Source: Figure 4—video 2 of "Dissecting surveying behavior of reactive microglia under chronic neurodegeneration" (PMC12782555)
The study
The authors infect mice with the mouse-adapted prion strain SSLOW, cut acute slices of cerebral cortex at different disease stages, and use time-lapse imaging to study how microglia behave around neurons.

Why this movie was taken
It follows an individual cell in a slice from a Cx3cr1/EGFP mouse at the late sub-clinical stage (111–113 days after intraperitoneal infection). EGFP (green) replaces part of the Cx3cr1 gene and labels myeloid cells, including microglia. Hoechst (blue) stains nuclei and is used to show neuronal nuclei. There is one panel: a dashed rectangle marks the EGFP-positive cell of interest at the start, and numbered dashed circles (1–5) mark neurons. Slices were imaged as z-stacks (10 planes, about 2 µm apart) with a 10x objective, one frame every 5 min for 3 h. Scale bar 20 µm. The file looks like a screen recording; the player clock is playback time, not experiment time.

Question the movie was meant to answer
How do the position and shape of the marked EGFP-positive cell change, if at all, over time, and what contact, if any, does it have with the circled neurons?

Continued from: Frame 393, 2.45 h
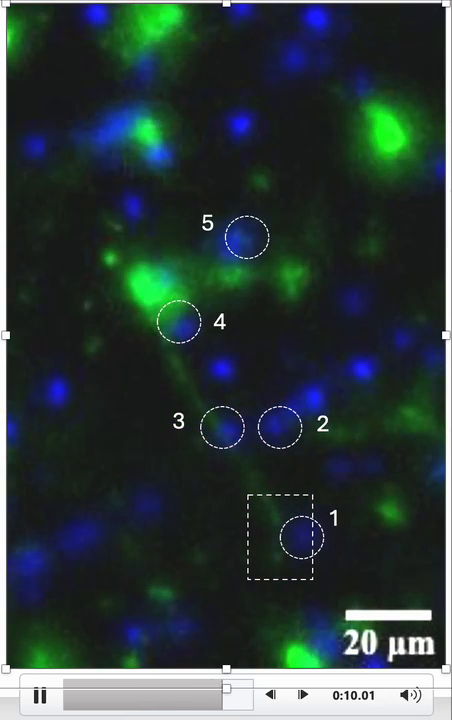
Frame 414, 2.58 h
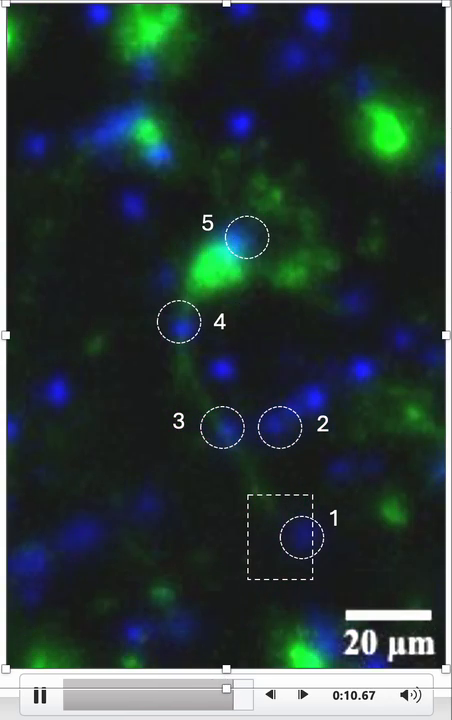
The marked cell commits to the neuron 5 side, leaving neuron 4 and bringing its soma against neuron 5. Over two imaging steps, probably about 10 min, the body first stretches along its sideways branch as the old leading spot disappears, moving roughly 10 µm. It then advances about 5 µm more and compacts until its EGFP overlaps neuron 5's Hoechst signal, so contact is likely. The soma uncovers an uncircled nucleus that stays in place, so the cell probably slid over or under it too.

EGFP-positive spots appear beyond neuron 5, then a lacy fan extends along its far sides. The neuron may be partly surrounded, but engulfment is not shown. This again resembles branched actin exploring ahead while actomyosin contraction moves the soma.

Behind, the thin strand bends past neuron 4 as the soma shifts, supporting its identity as this cell's trailing process. Its far end beside neuron 1 fades, suggesting release or withdrawal there, though a focus change could contribute.

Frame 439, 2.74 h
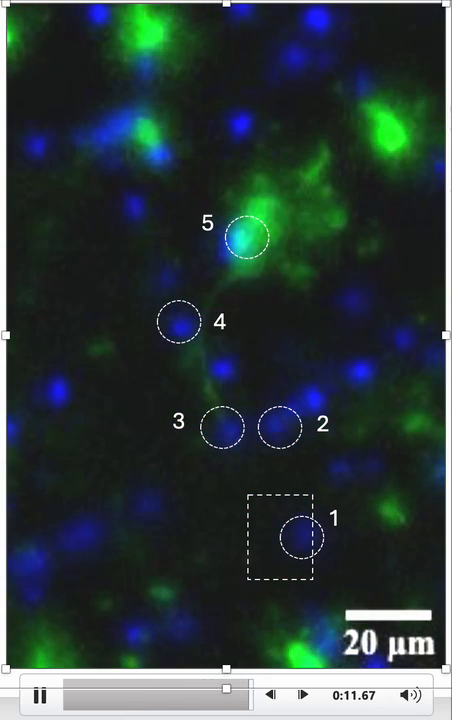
The marked cell carries its soma across neuron 5 and starts to emerge on the far side. Over three imaging steps, probably about 15 min, the bright body covers the neuron's Hoechst signal, centres on it, then pushes a lobe beyond it, about 12 µm in all. The nucleus stays put and its rear edge is uncovered again, so the cell is probably sliding over or under neuron 5, as at neuron 3; contact is very likely, but engulfment is not supported. Hoechst signal there brightens as the soma covers it, so part of it may come from the cell's own nucleus.

Ahead, a spiky branch on one flank grows, then withdraws, while the rest of the fan broadens, sends out finger-like tips and receives the soma's cytoplasm. Selecting one branch thus seems to steer the cell again.

The trailing process continues to shorten from its far end, which no longer reaches neuron 1. It draws in by about 5 µm over the first two steps while straightening between the soma and neuron 3, then by about 20 µm in the last step, leaving its tip at neuron 3. This supports the earlier suggestion of release, probably of a last attachment under tension, although focus could contribute.

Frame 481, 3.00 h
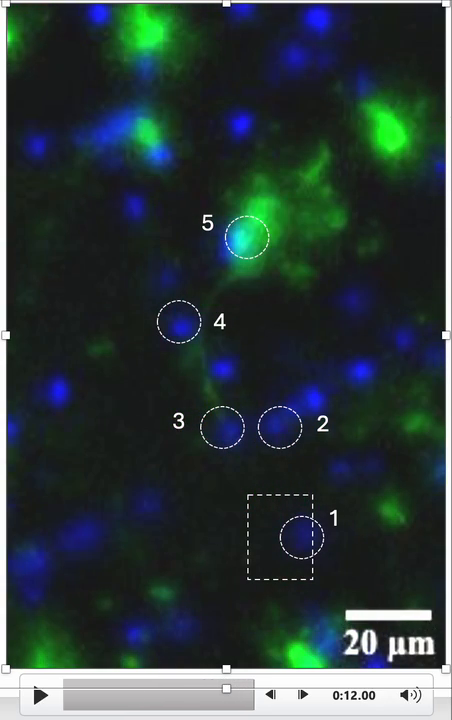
The marked cell shows no further behaviour here: the player stops at 0:12.00 with every EGFP-positive process unchanged, so this is the last time point held on screen, not a cell coming to rest at neuron 5. The soma still overlaps that neuron's Hoechst signal, its fan spreads beyond, and the thin trailing process runs back past neuron 4 to neuron 3. Whether the cell would have moved on is unknown. The rear process had been shortening over several steps, but its large final withdrawal to neuron 3 rests on one.

Overall, this reactive cell ended roughly 73 µm from its start near neuron 1, after a winding path of about 110 µm, lingering at neuron 2 before passing neurons 3 and 4 more quickly. All five nuclei stayed in place, favouring serial, temporary body-to-body contact over engulfment, although membrane contact remains unproven. Branched exploration followed by movement of the soma along one branch probably steered it; the movie does not identify the guiding signal or show the neurons' response.

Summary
Reactive microglia can survey by moving the whole body as well as their processes. The marked EGFP-positive cell, probably a microglia, starts curved against neuron 1. It withdraws its first processes, rounds up and by 0.99 h sends a protrusion toward neurons 2 and 3, then leaves neuron 1 by 1.33 h. It stays against neuron 2 until about 1.93 h, reshaping with little net movement. From 2.05 h it spreads a branched fan, then passes neuron 3 (2.21 h) and neuron 4 (2.34–2.45 h), reaches neuron 5 by 2.58 h and overlaps it at the end. It finishes about 73 µm from its start after a path of about 110 µm, moving less than 1 µm per step at times beside neuron 2 but up to 10 µm per step later. In the study's uninfected slice, the microglial somata that could be followed shifted less than 10 µm over 3 h. Cytoplasm repeatedly follows one branch while the rear thins and draws in; branched actin ahead and actomyosin contraction behind probably drive this, but neither is labelled. Label times include a held opening: the 36 time points fit 5-min steps, so 0.99, 1.61 and 2.21 h are about 35, 85 and 130 min.

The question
The cell changes position and shape greatly, which the movie answers clearly. It goes from a crescent at neuron 1 (0.00 h) to a compact oval with a new protrusion (0.99 h), a blunt body at neuron 2 (1.61 h), a spindle leaving neuron 3 (2.21 h) and a broad fan at neuron 5 (3.00 h). Contact is answered only partly. The soma borders or overlaps all five circles in turn, so serial body-to-body contact is likely, longest at neuron 2 (about an hour). Stacked planes and blur cannot prove membrane contact. The nuclei stay in place after it passes, so the cell did not engulf and remove neurons 1–4; its encounter with neuron 5 is unfinished. More nuclei show up with time, probably because Hoechst keeps loading; the uninfected slice does the same.

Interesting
1. The cell spreads a branched fan, then its soma follows one branch (2.05–2.58 h). Branch competition may choose its path. I am fairly sure of the sequence, not of its cause. Imaging an actin reporter and applying local ATP or UDP sources, with P2Y12 or P2Y6 blocked, would test it; microglial mobility is not solely dependent on P2Y12 in related work (PMC13365027).

2. A thin trailing strand marks much of the path. It reaches neuron 1 until about 2.45 h, then shortens step by step and ends at neuron 3. It could be a lasting adhesion to visited neurons or a passive tether. I am moderately sure it belongs to this cell. Sparse labelling at high resolution would test its identity, and laser cutting its tension and effect on migration.

3. The cell lingers at neuron 2 but passes neurons 3 and 4 quickly, while some EGFP-positive neighbours barely move. Dwell time may reflect neuronal state, tissue obstacles or the cell's own cycle of motility. The pause is clear, but one cell cannot separate these. Tracking many cells with neuronal calcium and stress reporters, in infected and control slices, would.

